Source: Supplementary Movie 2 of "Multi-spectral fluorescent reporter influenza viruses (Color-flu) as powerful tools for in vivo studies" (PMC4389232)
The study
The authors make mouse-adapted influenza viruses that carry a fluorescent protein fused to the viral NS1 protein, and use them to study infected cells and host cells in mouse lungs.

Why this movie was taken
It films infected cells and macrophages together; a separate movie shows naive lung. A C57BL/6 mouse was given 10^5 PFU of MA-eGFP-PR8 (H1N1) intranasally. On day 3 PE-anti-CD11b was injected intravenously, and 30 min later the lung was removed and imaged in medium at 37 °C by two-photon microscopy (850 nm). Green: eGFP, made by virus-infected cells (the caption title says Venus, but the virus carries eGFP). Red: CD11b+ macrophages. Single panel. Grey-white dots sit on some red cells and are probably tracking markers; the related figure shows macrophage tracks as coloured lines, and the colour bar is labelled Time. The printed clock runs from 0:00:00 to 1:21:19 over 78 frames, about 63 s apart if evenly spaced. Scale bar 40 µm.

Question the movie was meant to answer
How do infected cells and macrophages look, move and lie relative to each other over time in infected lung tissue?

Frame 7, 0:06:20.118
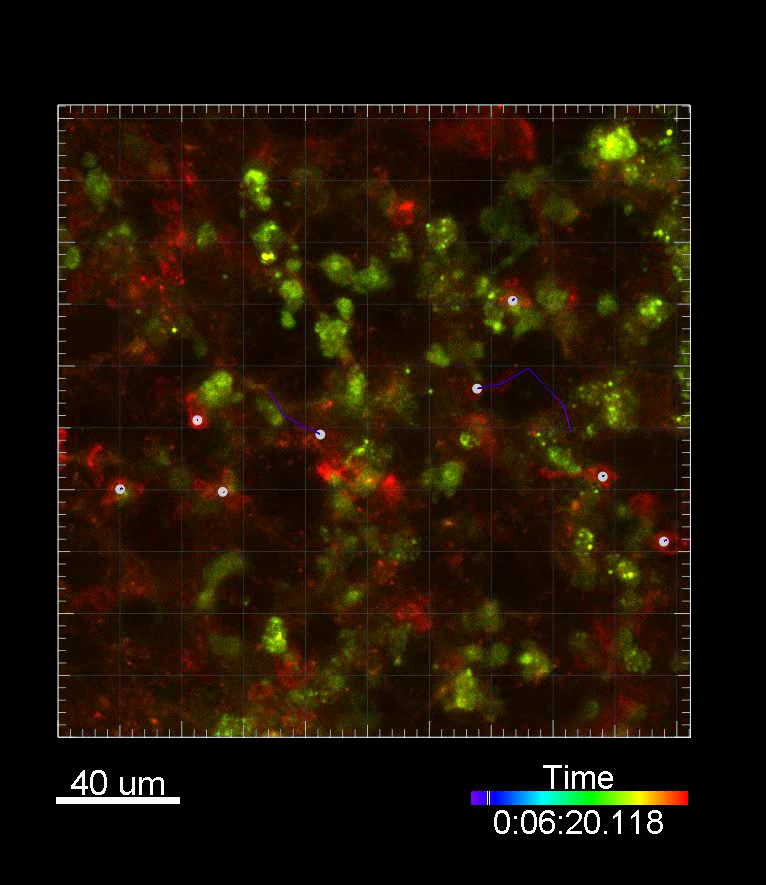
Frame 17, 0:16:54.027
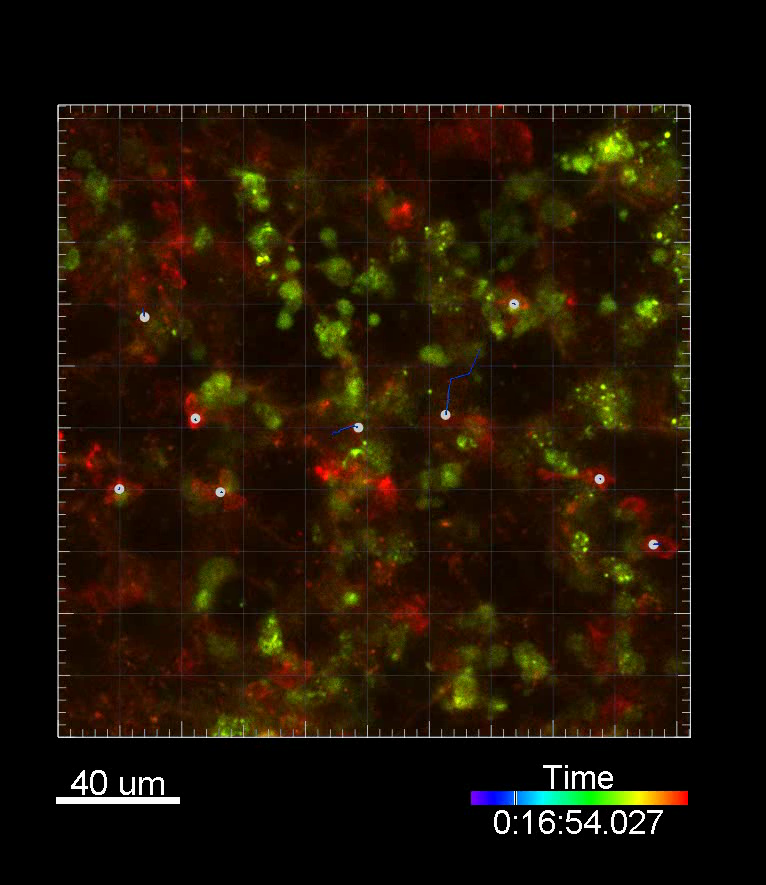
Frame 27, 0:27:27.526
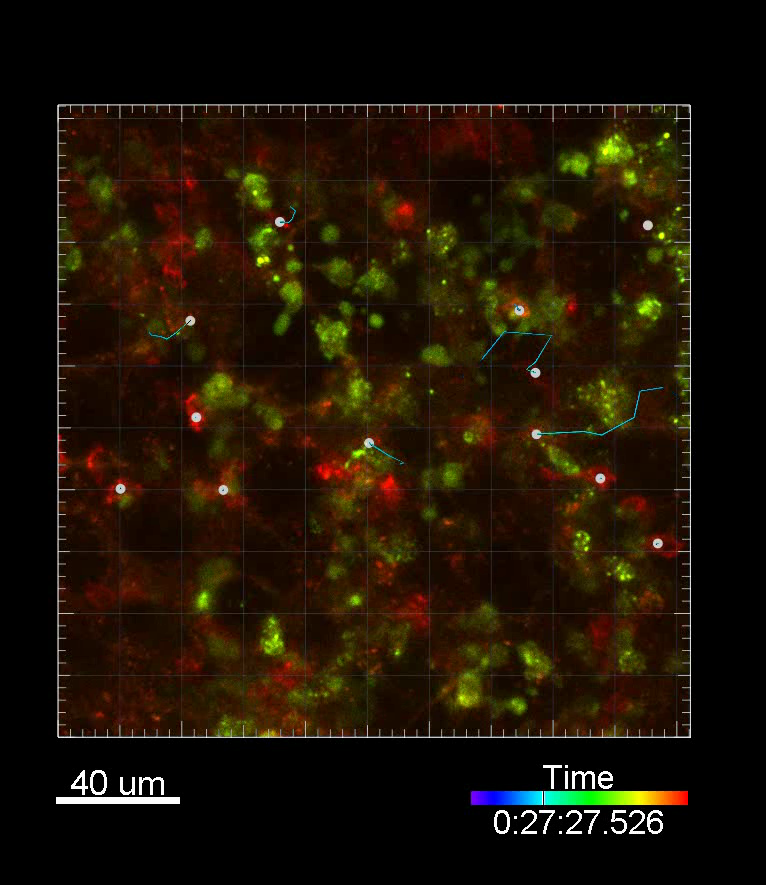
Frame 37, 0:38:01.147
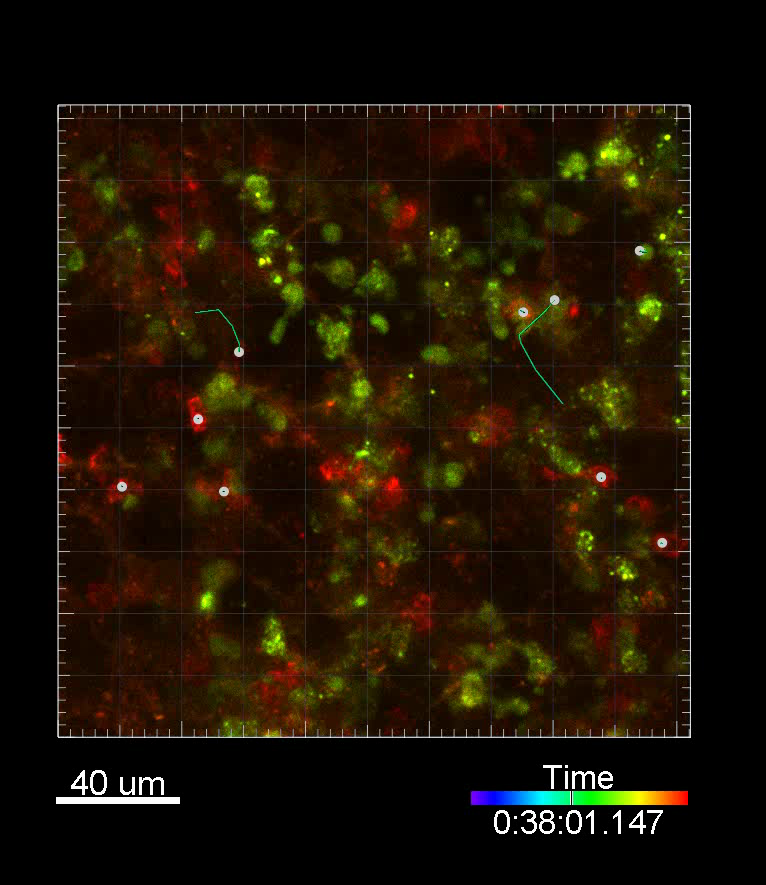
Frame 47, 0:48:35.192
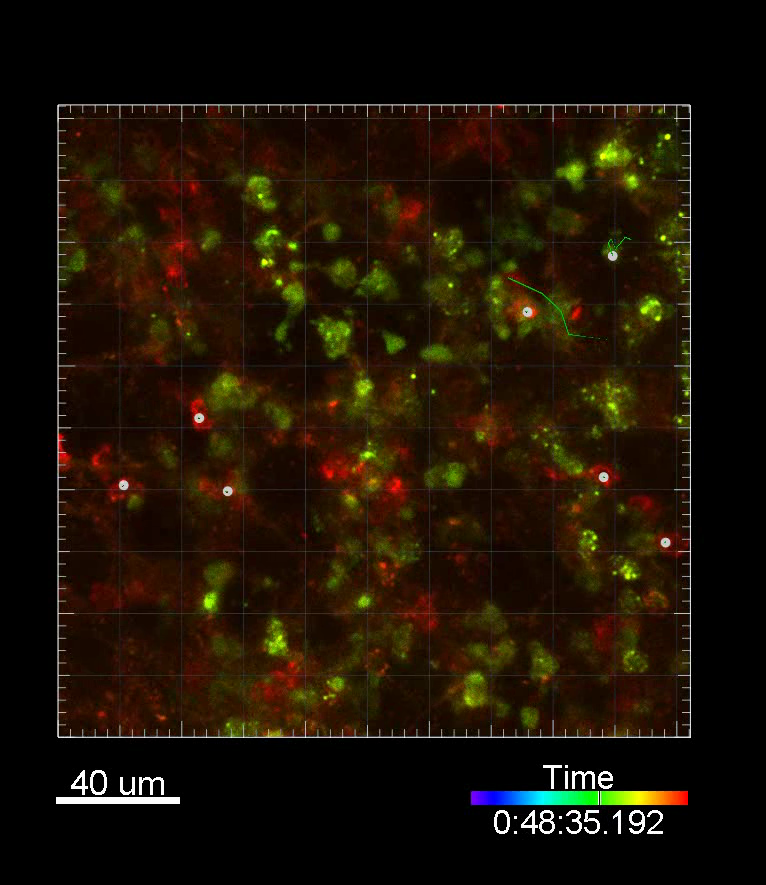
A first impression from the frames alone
A body shed next to an infected cluster turns into a bean, then a wedge, like a motile cell. Seen: a lobe appears on the cluster by 0:02. A separate round body lies beside it from about 0:13, brightens, lengthens to a bean by 0:38–0:43, and becomes a compact wedge by 0:46. It rounds by about 0:59, while the parent cluster stays in view. Inference: round-to-elongated-to-wedge changes without fragmentation look more like a living cell with cortical tension than an inert bleb. Options are an extruded live infected epithelial cell, an eGFP-carrying leukocyte leaving the cluster, or a large vesicle passively deformed by its surroundings. Live infected cells leaving epithelium and moving would matter for spread.

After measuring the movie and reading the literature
An infected-cell bulge empties into a separate-looking blob
In one event in a flu-infected mouse lung, a bulge on a cluster of infected cells emptied over about 30 minutes into a blob some 9 micrometres away, which then stretched, jumped and became compact, behaving more like a tethered cell fragment than a crawling cell.

The first reader saw a round body beside an infected cluster become a bean, then a wedge, and thought it looked like a motile cell. The shapes are real, in one event. Where the body came from weakens the motile-cell reading. What cannot be tested comes first: there is no nuclear, membrane or death label and no depth, so a bleb and a small whole cell cannot be told apart directly.

Within about five minutes a lobe swells from the cluster. At frames 11-13 it puts out a small nub; one frame later a 5 µm round body sits about 9 µm away, and the lobe has lost 10.4k units of green while the body has 10-13k. Eleven quiet minutes follow, with no signal in the gap. At frame 26 a bead appears there; gap signal persists while the body fills and returns to background by frames 42-44. Between frames 25 and 45 the body gains 15.1k and the lobe loses 14.6k. Their sum varies by 5%, at worst 19% above its starting value, although the lobe falls about tenfold. Among 4,148 windows the four that best mirror the lobe's losses all contain the body.

While filling, the body lengthens to 11 µm. Just after the gap signal has gone it jumps 5.9 µm and becomes a wedge with a tail pointing back. It compacts, stays intact and then moves 1.5 µm net over the last 18 frames. Its total green hardly changes, so this is change of form.

I infer a tethered bleb or cytoplasmic fragment. A neighbouring protrusion that the authors label blebbing also elongates, before fragmenting, so elongation is no sign of a motile cell here. The red/green ratio gives no hint of CD11b. The serious rival is a small living cell squeezing through a gap: growing front, emptying rear and sudden release would look similar.

I looked for other cases in the movie: of seven growing isolated bodies, two had a matching nearby loss, this one and one unproven candidate. The naive movie has no infected cells.

The paper mentions apoptosis-like blebbing but arrows a different protrusion; its Fig. 3b panels show the lobe unmarked and appear to crop out the body. Blebs separated by strings, influenza-induced beaded protrusions in monocytes, and blebs filled by redistributed cytoplasm are known. I found no report of this slow emptying in infected lung; it is one event of a known kind.

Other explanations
(1) One small living eGFP+ cell (leukocyte or extruded epithelial cell) squeezing through a narrow gap, lobe and body being its two halves. For: content conserved, front grows as rear empties, thin link, sudden rear release, no fragmentation. Against: halves about 9 µm apart with no detectable link for 11 frames; little travel afterwards (1.5 µm net, frames 60-78), whereas 127 of 741 CD11b-tracking-dot steps exceed 2 µm per frame (rough linking); no CD11b excess. Probability 0.22.
(2) Independent leukocyte unrelated to the lobe. Against: matched 10k step, 15k exchange, gap signal. Probability 0.04.
(3) Fixed object drifting through focus, or display artefact. Against: conserved signal through shape change, no drift, not at sampled codec spikes for 14 and 45. The render appears to be a projection, so depth motion cannot be read. Probability 0.04.
(4) Passive vesicle moved by an unlabelled cell: may explain the jumps at 45 and 57-59 (a neighbouring green object also changes at 57-60); compatible with the bleb reading; as sole explanation 0.05.

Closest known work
Nearest: PMC4490561 (opened, passages): apoptotic monocytes form beads on strings; it describes T cells whose large blebs are separated by string-like apoptopodia into ~5 µm bodies. Same: thin link, body size. Differs: culture, immune cells; beaded form reported absent in the epithelial lines tested.
PMC7210108 (opened, passages): PR8 influenza induces beaded apoptopodia and apoptotic bodies in monocytes, including lavage cells on day 3. Differs: monocytes outside tissue.
PMC6391022 (opened, passages): zebrafish germ-cell blebs fill by redistributed cytoplasm at constant total volume. Differs: seconds, living migrating cells.
PMC4389232 (source, opened): same movie, reports blebbing; not this body or transfer.
PMC13419584 (opened, passages; preprint): motile anuclear neutrophil fragments in inflamed lung capillaries; a lead for the motile-fragment reading.
PMC11852777 (not opened, abstract only): live-cell extrusion in measles-infected airway epithelium.
Left as new: slow (about 30 min) near-complete emptying of one lobe into another compartment in infected lung tissue, one event.

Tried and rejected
Drift; saturation (none in the lobe, none in the body at frames checked); codec spikes at 14 or 45; CD11b identity; chance anti-correlation. A simple gain test was not specific (30 of 2,750 windows gained over 15k), so the multi-time-point scan was used. A first bridge profile was uninformative because of a grid line; repeated off the grid line it found the signal. A search for other such pairs gave only one further candidate among 7 growing bodies, so I do not claim a general behaviour. A check returned no output and was rerun as a check. Threshold 12 and one fixed-box value (frame 73) mis-segment. Shape-derived volumes not relied on.

